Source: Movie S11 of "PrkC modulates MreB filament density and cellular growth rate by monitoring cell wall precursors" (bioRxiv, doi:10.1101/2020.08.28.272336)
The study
The authors ask how the rod-shaped bacterium B. subtilis adjusts cell wall synthesis and growth to nutrient conditions. MreB forms short membrane-associated filaments that move around the cell circumference with wall-building enzymes. RodZ is a membrane protein that binds MreB; earlier work reported that it can be phosphorylated at serine 85.

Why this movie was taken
To compare MreB in living cells carrying different RodZ versions. All cells express MreB-mNeonGreen, shown as white on black. Six panels in a row: the left three are labelled Maltose, the right three Glycerol (carbon sources in S750 minimal medium). Within each set, left to right: wild-type RodZ, RodZ(S85A) (cannot be phosphorylated at this site) and RodZ(S85E) (mimics phosphorylation). TIRF microscopy, which lights only the cell surface near the coverslip; one frame per second, 0.3 s exposures, 60 frames in the file. No clock is printed. Scale bar 2 µm.

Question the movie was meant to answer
How do the amount, arrangement and movement of the MreB signal compare between the three RodZ versions in each medium?

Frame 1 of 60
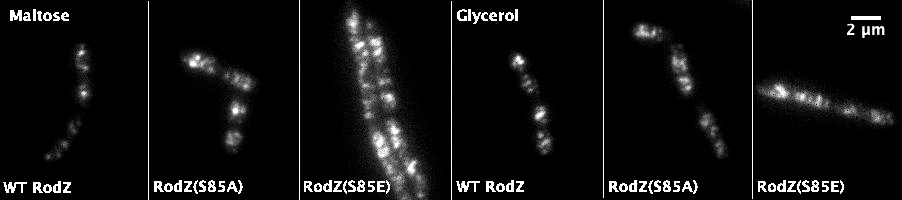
These Bacillus subtilis cells build their sidewall with MreB, an actin-like protein that forms short filaments on the inner face of the membrane. Earlier work showed that the filaments travel around the cell circumference together with enzymes that insert peptidoglycan, and that this synthesis drives the motion. Filament number therefore helps set how much wall insertion is under way. RodZ spans the membrane and binds MreB, so a phosphate on serine 85 could let the cell tune filament assembly or activity to its carbon source. S85A blocks that modification and S85E imitates it; the coming minute can test whether either changes filament number, arrangement or movement.

In all six strain and medium combinations, MreB-mNeonGreen is already assembled into discrete patches along the cell surface, some elongated across the rod, so neither substitution abolishes assembly. The dark gaps probably mark septa or poles between chained cells. In maltose, wild-type cells carry sparse, mostly small foci, S85A cells somewhat brighter clusters, and the two adjacent S85E chains crowded, bright patches over a hazier background, perhaps unassembled or out-of-focus MreB. In glycerol the three strains look more alike, with wild type also carrying bright patches. With so few cells and unknown contrast scaling, these abundance differences are provisional, and one frame cannot show movement.

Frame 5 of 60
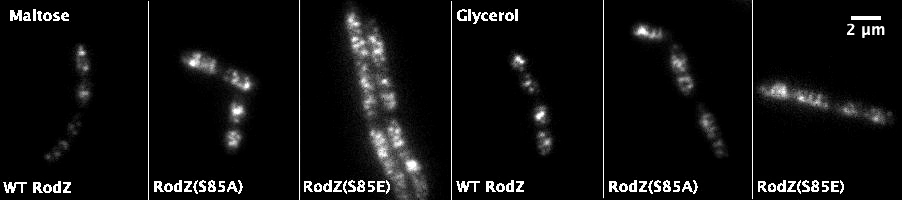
MreB filaments slide around the circumference while keeping their positions along each rod. In the S85E cells in maltose, many foci shift by about 0.2 µm across the cell within four seconds, roughly 50 nm per second, with almost no shift along it; one starts at the edge of an upper cell and heads inward. Two broad bright patches in neighbouring cells loosen as foci within them move this way, some in opposite directions. The patches were therefore probably several filaments lying closer together than the microscope can separate. A nearby oblique patch becomes compact and stays bright.

S85A foci in maltose and S85E foci in glycerol also cross the rod at roughly 40–60 nm per second, so neither substitution stalls MreB. Single-molecule work on B. subtilis gave 41 nm per second for moving MreB [PMC11208587], so these cells are in the range expected of wall-building complexes. In wild-type maltose cells, one prominent focus dims and spreads, but most foci shift little. S85E in maltose remains the most crowded.

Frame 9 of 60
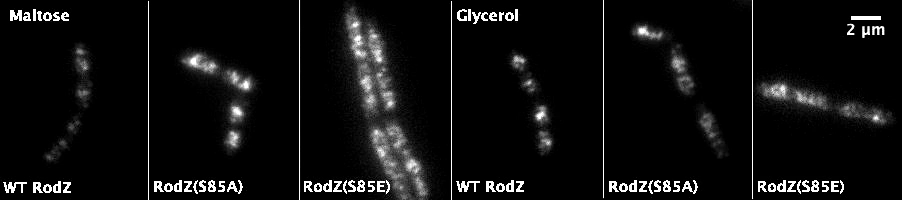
MreB filaments in the S85E cells in maltose keep crossing the rod, so crowding has not locked them in place. About half the foci that can be followed move across the cell faster than 25 nm per second. Two of them, one in an upper cell of each chain, travel steadily at 50–60 nm per second in opposite senses. Opposite directions side by side fit independent filaments, each pulled by its own synthesis, rather than a sheet drifting together. The compact, very bright cluster seen earlier stays intense for about two seconds, then dims and spreads, so it was not a lasting aggregate.

MreB in S85A cells in maltose moves just as readily: in each of the two cells at the end of the chain, a focus advances about 0.2 µm across the rod in four seconds. Most wild-type foci move more slowly. The brightest wild-type focus in glycerol, for example, only creeps sideways at under 20 nm per second, as expected if fewer filaments there are driving wall insertion, though overlapping filaments could also hide motion.

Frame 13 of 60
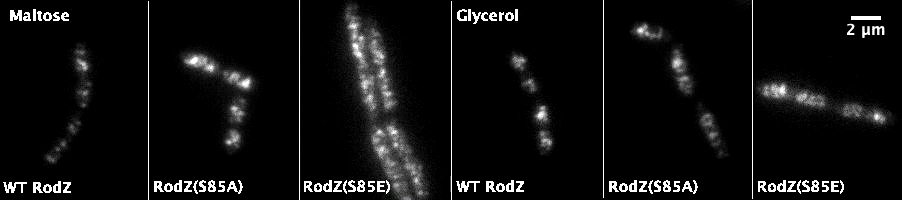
MreB in the S85E cells in maltose completes long transverse runs. In an upper cell, the focus that set out from one edge is now close to the other, having crossed about 0.6 µm of the visible face at a steady 50 nm per second without shifting along the rod. A second focus in the cell beyond the junction follows the same kind of path. Distance travelled in proportion to time is the mark of driven motion, not diffusion, so the phosphomimic leaves filaments coupled to wall synthesis.

Other sites change without an obvious path. In one cell, a broad bright cluster shrinks and dims over four seconds while a hazy patch near the same cell's end sharpens into a bright focus. Gain and loss together cannot be bleaching alone, so filaments are probably entering and leaving the TIRF zone or exchanging subunits.

A prominent S85A focus in maltose breaks into weaker foci while others there move across the cell. Wild-type changes stay small in both media, and the abundance ranking in maltose is unchanged.

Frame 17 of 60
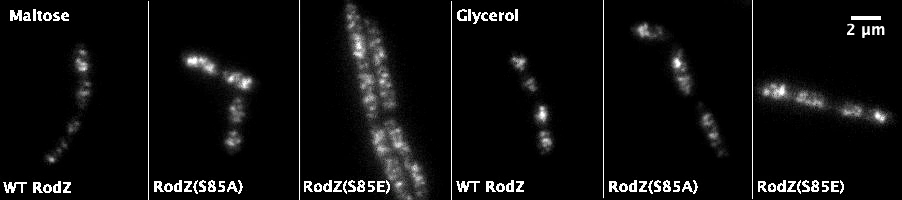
MreB filaments in the S85E cells in maltose keep crossing the rod, so the phosphomimic has not stalled them. In an upper cell, a focus moves from the edge inward at about 50 nm per second, nearly perpendicular to the cell axis. In the adjacent chain, a diffuse patch condenses into a narrow, oblique band mostly across the cell, while a bright focus farther along dims and smaller foci emerge beside it.

Wild-type MreB in maltose now shows directed motion too. In the end cell of the chain, a focus brightens as it moves across the rod at about 35 nm per second, and the opposite end cell also gains signal. Wild-type RodZ therefore supports the same circumferential travel, with fewer filaments on show.

In glycerol, one S85A focus brightens strongly over these four seconds, probably through filaments gathering or growing at that site. The brightest wild-type focus persists and keeps creeping across its cell at only about 20 nm per second.

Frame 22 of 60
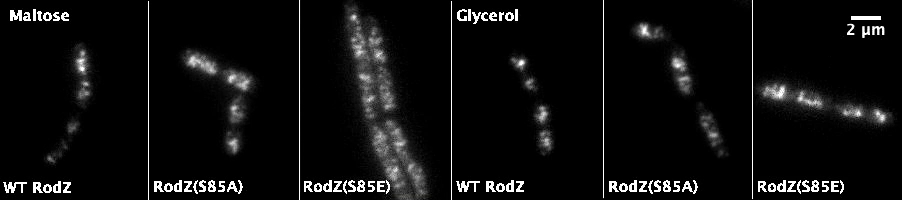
MreB in S85A cells in maltose is in the middle of long transverse runs, so driven motion does not need the phosphorylatable serine. In the far left-hand cell of that chain, a focus crosses the rod at about 50 nm per second, and foci in the cells at the other end shift about 0.3 µm in five seconds.

Wild-type MreB also redistributes. In glycerol, the brightest focus dims within about three seconds as its slow drift carries it off the cell's midline, so it may be turning out of the TIRF zone, while a focus in the end cell brightens and becomes compact. In maltose, signal in the upper end cell rises by about a quarter as neighbouring foci brighten side by side along the rod. Such a gain means more MreB at the surface or better contact with it, not bleaching.

S85E cells in maltose lose a large bright cluster progressively, leaving smaller foci; farther along, a diffuse patch narrows into a transverse band. In glycerol, the bright S85A focus dims while the end cell of that chain gains a compact one. S85E in maltose remains the most crowded.

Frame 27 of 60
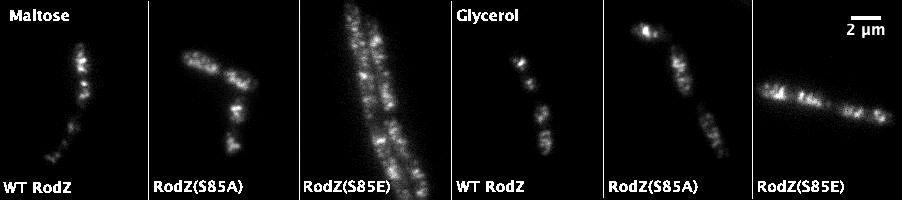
Two MreB foci in one S85E cell in maltose converge from opposite edges and meet, making a bright circumferential band. Within three to four seconds, each moves inward at roughly 40–60 nm per second, and they merge into one transverse structure spanning much of the cell width. Neither has to cross the whole width alone, so ordinary sliding explains the speed. Opposite directions at one position along the rod fit filaments that each run with their own synthesis enzymes.

In the adjacent chain, a focus near the junction travels about 0.3 µm toward the cell edge and brightens, close to 50 nm per second.

S85A cells also show runs: in maltose one focus crosses at about 55 nm per second while another brightens, and in the glycerol end cell one becomes compact and intense. Wild-type MreB grows brighter in the two upper maltose cells, while lower wild-type cells in glycerol weaken. S85E cells in glycerol sharpen their transverse bands. Losses in some cells and gains in others argue against bleaching as the main cause.

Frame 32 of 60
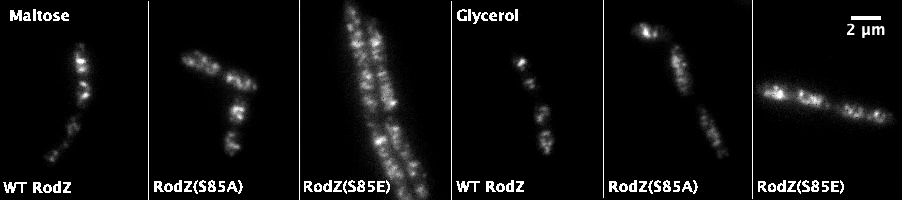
MreB in the S85E cells in maltose shows fixed and moving structures side by side. The band made by the two converging foci holds its place for five seconds. It may be the region where two oppositely moving filaments overlap, so that motion cancels to the eye, or the filaments may have paused. The focus near the junction goes on to the cell edge by about two seconds into this stretch, then stops there and stays bright. Travel down the curved side would look like a stop, but should also dim it, so a pause is more likely. Elsewhere in these cells, more than half the foci that can be followed keep moving. Tracking of single MreB molecules in B. subtilis found runs ended by reversals and long pauses [PMC11208587].

S85A foci in maltose continue to cross, one starting a steady run in the end cell at about 45 nm per second. In wild-type maltose cells, a focus in the end cell moves across the rod by about 0.2 µm while most others hold position. In glycerol, an S85E band shortens and the bright S85A end-cell focus weakens.

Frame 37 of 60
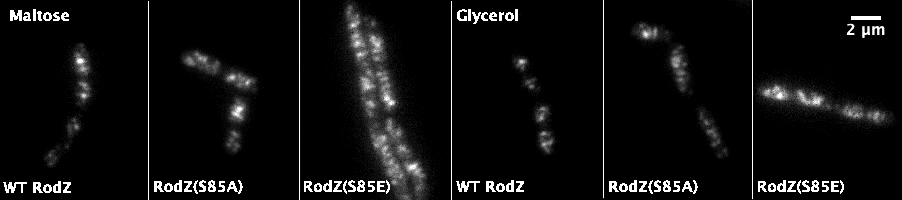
The two MreB foci that met in the S85E cell now part and continue toward opposite edges, so the band breaks up into a dimmer, broader patch. Leaving in opposite directions fits filaments that passed each other, though two that met and reversed would look the same. The band was thus a brief overlap, not a fixed ring.

In the lowest cell of the adjacent chain, two foci about half a micrometre apart along the rod give way within two seconds to one patch, which then sharpens into a bright transverse band. Circumferential sliding would not close an axial gap, so one site probably lost signal while the other gained filaments or subunits. The edge focus near the junction stays nearly in place and gains an inner neighbour, forming an oblique pair.

In S85A cells in maltose, the end-cell focus keeps crossing at about 45 nm per second and another stays bright and compact; in glycerol, the bright end-cell focus weakens into two narrow bands. Wild-type cells mostly keep their main foci with slight dimming, but one lower cell in glycerol gains signal.

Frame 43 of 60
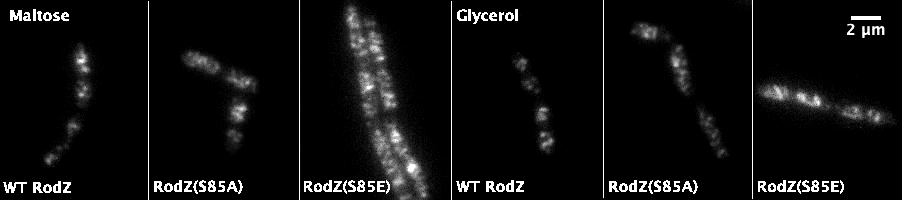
MreB in the S85E cells in maltose again combines stationary and changing structures. The transverse band in the lowest cell stays within 0.1 µm of one position for the whole six seconds, where a filament moving at 50 nm per second would have gone 0.3 µm. It is probably a paused filament or several overlapping ones.

Across the nearby junction, the long-lived edge focus weakens and shifts back inward, so its pause was temporary and may have ended in a reversal. On the other side, signal next to the junction fades while a focus deeper in the cell strengthens. In the adjacent chain, a broad patch condenses within about two seconds into a compact focus that then stays put, while patches farther along dissolve into haze.

In S85A cells in maltose, the bright focus dims steadily, but another cell's focus crosses at about 60 nm per second. In the wild-type maltose end cell, a focus likewise moves about 0.27 µm across the rod in five seconds; its neighbour dims while the cell at the opposite end gains signal. The end cell in wild-type glycerol weakens.

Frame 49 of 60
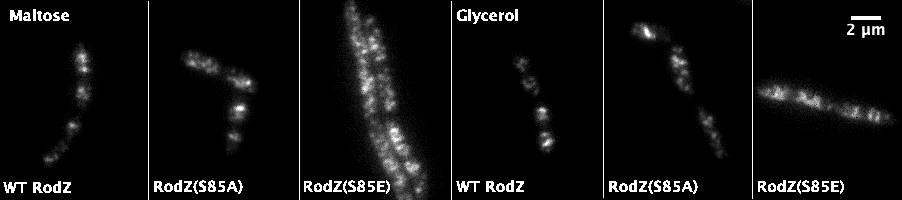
MreB in one S85E cell in maltose shifts toward the cell edge by roughly 0.3 µm over six seconds, mostly across the rod, at the same 50 nm per second as earlier runs. In the adjacent chain, the persistent structure in the lowest cell finally dims and splits into less bright parts, so it was probably several filaments separating or leaving the TIRF zone rather than a fixed aggregate. Across the junction, a small focus brightens and then broadens, while new signal beside its neighbour makes that cluster longer along the rod.

S85A cells can also build strong local structures: over about four seconds, the glycerol end cell gains a narrow, bright oblique band, and a maltose focus that had been dimming becomes compact and bright again, so bleaching was not the whole cause. Wild-type glycerol cells sharpen their lower foci. In wild-type maltose, the upper cells dim slightly while a focus in the third cell brightens without moving far, so local gain is possible there even with few filaments.

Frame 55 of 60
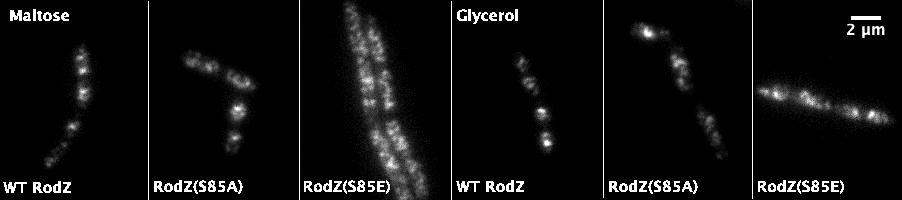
MreB in the S85E cells in maltose keeps moving while some clusters disperse and others gather. In both chains, several foci advance about 0.3 µm across the rod in six seconds, at 50–60 nm per second. Just beyond one junction, the elongated cluster first concentrates into a compact focus for about two seconds, then dims and spreads into a patchwork of weaker foci. In the neighbouring chain's lower cell, hazy signal strengthens over the same seconds into a brighter focus, so bleaching cannot account for both changes.

Above that junction, a single focus broadens across the rod within about two seconds into a transverse pair. Filaments moving in opposite directions, as seen earlier in this chain, could do this, but the change is rather fast for ~50 nm per second, so new signal at one edge probably contributes.

Wild-type cells gain signal: in maltose the second cell brightens by about a third, and a glycerol cell recovers signal lost earlier. In glycerol, the narrow oblique S85A band shortens into a rounder focus, so that arrangement was transient.

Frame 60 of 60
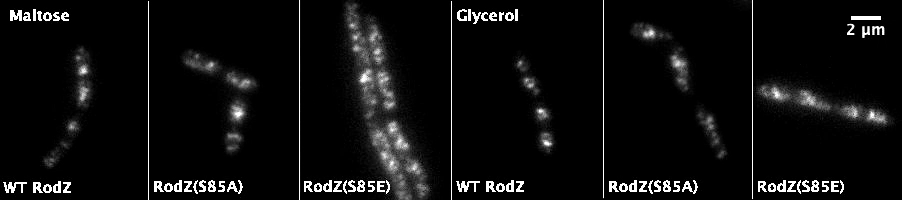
MreB in the S85E cells in maltose is still being rearranged as the minute ends. In one upper cell, a transverse patch shifts its peak about 0.25 µm toward the cell edge within two seconds, then stays there and brightens. That is too fast for one filament at ~50 nm per second, so overlapping filaments or subunits probably gathered at the edge. Nearer the junction, the transverse pair loses its outer focus within about two seconds, and the remaining one weakens. Across the junction, another focus fades into haze.

An S85A maltose cell resolves a narrow transverse band, while the brightest wild-type glycerol focus dims.

Over the minute, neither substitution abolishes MreB assembly or its circumferential motion. Directed runs at about 30–60 nm per second are frequent in S85E and S85A cells in maltose, fewer in wild type there, and scarcest in wild type in glycerol. S85E cells also carry the most signal in both media, with the larger gap in maltose. This would fit a phosphomimic that puts more filaments to work, but with one or two chains per condition and unknown contrast scaling it remains a hypothesis.

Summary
MreB filaments lie under the *B. subtilis* membrane and, from other work, circle the rod with enzymes that insert new wall. RodZ binds MreB, so its phosphorylation could adjust filament formation to the carbon source. From 0 s, MreB is assembled into foci and short transverse bands in all six conditions. Foci move across the rods with little shift along them, as circumferential motion predicts. In S85E cells in maltose, one crosses about 0.7 µm at 50 nm per second (0–14 s), and runs recur throughout. S85A foci in maltose cross as fast (13–29 s). Wild-type runs are fewer: one in maltose at about 35 nm per second (23–33 s), and a slow drift under 20 nm per second of the brightest glycerol focus (0–29 s). In one S85E cell, two foci meet from opposite edges (22–26 s), overlap as a band and part again (32–38 s). Another focus runs to a cell edge, pauses for about ten seconds and weakens by 42 s. Signal rises in some cells as it falls in others, and wild type in maltose ends brighter than it began, so bleaching is not the main cause of the changes.

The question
The movie answers much of this, within few cells. Amount: in maltose, signal per length of chain is about two to three times higher in S85E than in wild type, with S85A between; S85E foci are also closer together (about 1.5–1.8 per µm against 1 for wild type and S85A). Two S85E chains lie side by side, which exaggerates the difference to the eye. In glycerol the strains differ less, although S85E is still the brightest (frames 1, 27 and 60). Arrangement: transverse foci and bands occur in all strains. Movement: in maltose, about half of followed stretches in S85E exceed 30 nm per second, about a third in S85A and 10–25% in wild type; in glycerol, about 5% in wild type, 20–25% in S85A and 10–20% in S85E. Most fast foci reach similar speeds, so the difference looks more like how many filaments move than how fast each goes. In another wild-type recording from this study, fast stretches were also fewer in maltose and glycerol than in richer media. All this fits phosphorylated RodZ putting more filaments to work in maltose, but one or two chains per panel, unknown contrast scaling and unknown expression keep it provisional.

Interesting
First, two MreB foci in one S85E cell approach from opposite edges, merge and separate (frames 23–39). I am fairly sure of the paths, less sure that the filaments passed rather than reversed. Sparse single-molecule labelling would tell.

Second, moving and stationary MreB coexist within S85E chains in maltose; one band stays put for over ten seconds. Other work found MreB runs ended by long pauses or reversals [PMC11208587], and directed, diffusing and constrained subpopulations [PMC6355991]. Here the stationary ones could be paused or several overlapping filaments. Tracking with a wall-synthesis inhibitor would separate these.

Third, S85A in maltose moves more than wild type, which a simple "phosphate on means active" model does not predict. It may only reflect this one chain. Tracking many cells at matched MreB levels would test it.

